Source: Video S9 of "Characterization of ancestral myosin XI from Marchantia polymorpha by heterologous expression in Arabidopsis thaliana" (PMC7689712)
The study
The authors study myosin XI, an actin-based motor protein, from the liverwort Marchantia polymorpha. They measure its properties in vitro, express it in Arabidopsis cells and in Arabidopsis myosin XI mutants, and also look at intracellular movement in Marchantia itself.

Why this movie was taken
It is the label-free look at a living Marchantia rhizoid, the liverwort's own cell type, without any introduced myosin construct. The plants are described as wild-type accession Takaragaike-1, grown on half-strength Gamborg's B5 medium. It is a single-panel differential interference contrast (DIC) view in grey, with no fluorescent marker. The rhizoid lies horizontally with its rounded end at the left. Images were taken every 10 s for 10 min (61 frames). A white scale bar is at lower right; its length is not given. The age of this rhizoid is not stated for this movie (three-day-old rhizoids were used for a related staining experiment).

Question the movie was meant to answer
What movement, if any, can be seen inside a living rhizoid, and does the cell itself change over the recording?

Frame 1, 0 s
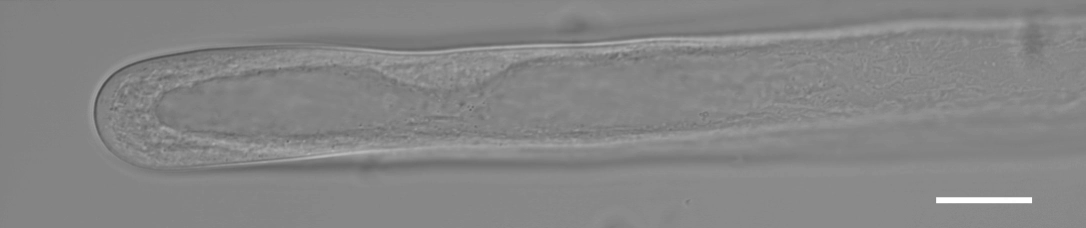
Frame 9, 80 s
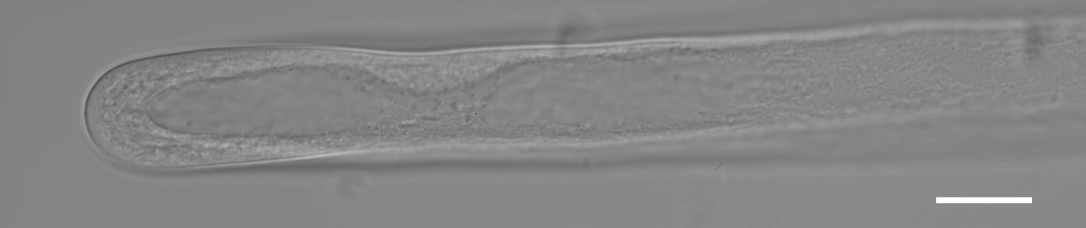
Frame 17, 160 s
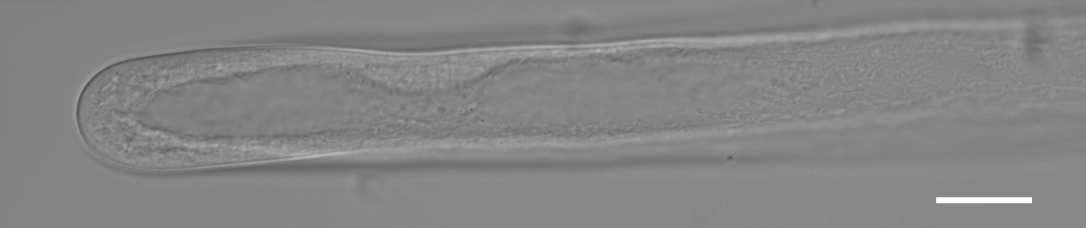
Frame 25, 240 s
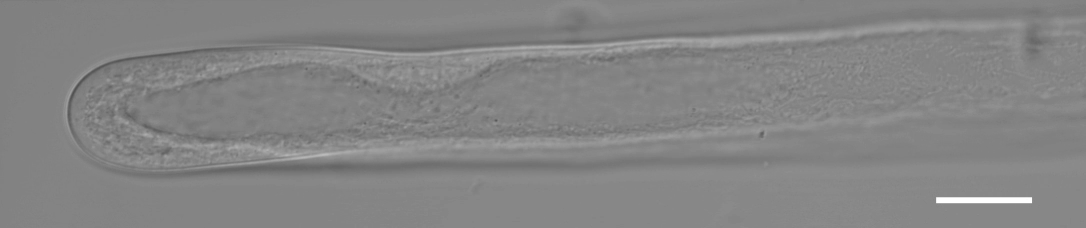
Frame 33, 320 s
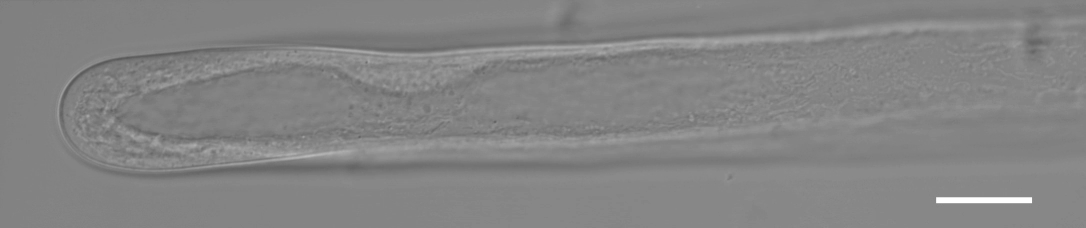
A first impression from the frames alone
The new cell length appears as granular bridge cytoplasm, not as a longer front vacuole. Frames: the apex gains about 0.67 bar in 10 min. The front vacuole lobe moves forward at nearly constant length, the cap stays similar or slightly shallower, and the wedge moves with the tip. The front of the rear vacuole lobe barely moves against the shank. In this optical plane, most of the added length therefore appears in the granular bridge behind the wedge, which lengthens markedly. Known: tip-growing plant cells usually take up most new volume by vacuole enlargement. Inference: the tip-side unit of cap, front lobe and wedge may be towed as a module and separate from an anchored rear domain. The rear vacuole may also enlarge out of plane.

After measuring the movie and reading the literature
Growing rhizoid: contents creep forward, not anchored
In the one liverwort rhizoid filmed, most of the visible contents crept forward as the tip grew 6.7 micrometres in ten minutes, and the granular patch between two clear vacuole regions lengthened because its front moved faster than its rear, not because the rear of the cell was anchored.

What could not be tested comes first. There is one rhizoid, one plane and ten minutes. S10 is the same cell in a mitochondrial stain, not a repeat. No tonoplast or nuclear marker, stack or inhibitor movie exists, so volumes and mechanism are open.

A rhizoid lengthens at its tip, and something must fill the new space. The first reader saw a granular bridge between two vacuole lobes take it up, and inferred a towed front and an anchored rear. The tip does grow 6.7 um. The front lobe and cap keep roughly constant length and the wedge follows the apex. The bridge widens by 3 to 6 um in 3 of 4 measures; the fourth, with few mitochondria at its edge, shrinks.

The anchored rear is not supported. The rear lobe's front edge advances a quarter to two thirds of the tip's travel in 4 of 4 mid-height measures, although a fixed threshold at one height shows retreat and the edge near the top of the lobe does not advance. Its back border advances too, and the clear area in the field falls in all six settings. Net drift is tipward in 40 of 40 windows about 25-88 um behind the apex.

What lengthens the bridge is a speed difference. Its front moves at about 0.7 um/min and its rear at 0.4 to 0.5, next to a slow zone under the rear lobe. The slow zone is significant in 3 of 4 bands, lasts through all three thirds of the film in the low bands, and is absent in the upper mitochondrial band. Synthetic shifts, dirt and the tip wall read correctly.

This is not a solid plug. Of 422 mitochondrial tracks, 322 went tipward and 65 rearward, with 17 of 61 rearward in the slow zone. Rear material outruns the tip in only 1 of 4 bands. One window at the far right showed no forward drift, probably because it lies outside the tapering cell.

My reading is net, growth-coupled forward drift with a locally slow lower strand, at about 60%. That vacuole enlargement nearer the base balances it is inference. The lobes may be a single vacuole, since the dark line is unbroken beneath the wedge.

The paper reports flow and tip growth in S9 and 0.04 um/s for mitochondria, but no vacuole account or axial profile was found. The tip's 0.011 um/s is about a quarter of that speed. Organelles that follow the tip are known in root hairs. What remains new is small: an axial speed profile in one liverwort cell. More rhizoids, with tonoplast and nuclear markers in 3D, would decide it.

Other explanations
(1) Towed front module separated from an anchored rear domain (first reader). For: front lobe and wedge keep pace, bridge widens, slow zone behind, rear-lobe front fixed at two height settings. Against: net drift is tipward behind the zone as well and the back border advances. As a fully anchored domain about 5%; as a locally slow or partly anchored lower strand about 25%, and untested mechanically.
(2) Out-of-plane vacuole or changing plane geometry. For: the dark line runs unbroken from front lobe under the wedge to rear lobe in tip-frame means, so the lobes may be one vacuole crossed by a cytoplasmic layer; S10 puts mitochondria mainly in the lower bridge. Not testable without stacks. About 50% as a contributor, 10% as the whole story.
(3) Two-way motor transport with a tipward bias rather than bulk drift. For: 15% rearward tracks. Against: DIC texture of wedge and lobes drifts at near tip speed. The two can coexist; about 25% as the main cause.
(4) Net growth of bridge cytoplasm. Mean mitochondrial signal in the tip-fixed bridge window is flat (19.7, 19.6, 19.5), next window back 10.5->12.6. Mitochondria are not a cytoplasm volume marker. About 5%.
(5) Drift or splicing: excluded by dirt and even frame differences. About 1%.
(6) Wedge is the nucleus: nearly free of mitochondria and tip-following; no marker, untested, about 45%. Changes the name only.

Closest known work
Nearest opened: PMC11178823 (passages): in growing Arabidopsis root hairs the nucleus migrates behind the tip and its speed falls in step with growth rate. Same: organelle follows the tip. Different: nucleus only, no axial map of vacuole and cytoplasm. Left as new: the axial speed profile and bridge widening in one liverwort rhizoid. PMC3476433 (opened, passages): moss protonemata, organelle zonation and slow motility; reviews pollen tubes and root hairs with large vacuoles behind the apex; no axial profile in the passages read. PMC10654324 (opened, passages): dense tip cytoplasm in rice root hairs; fast streaming. PMC3792037 (opened, passages): vacuoles reach the root-hair tip after actin disruption. PMC8177534 (opened by keyword): no text on vacuole or nuclear position found. PMC5544698 (not opened, abstract): bulk forward translocation in growing neurites. The search was limited to 10 queries of open papers.

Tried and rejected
Mitochondrial edge at y96-106 for the front lobe's rear end (unstable; gives bridge shrinkage, reported). Fixed texture thresholds (rear-lobe front depends on height and threshold). Phase correlation of the shank wall (featureless along x). Mitochondrial area at the highest threshold merges the lobes. My earlier claims that nearly everything moves as a whole, and that some material outruns the tip, were narrowed after a check.

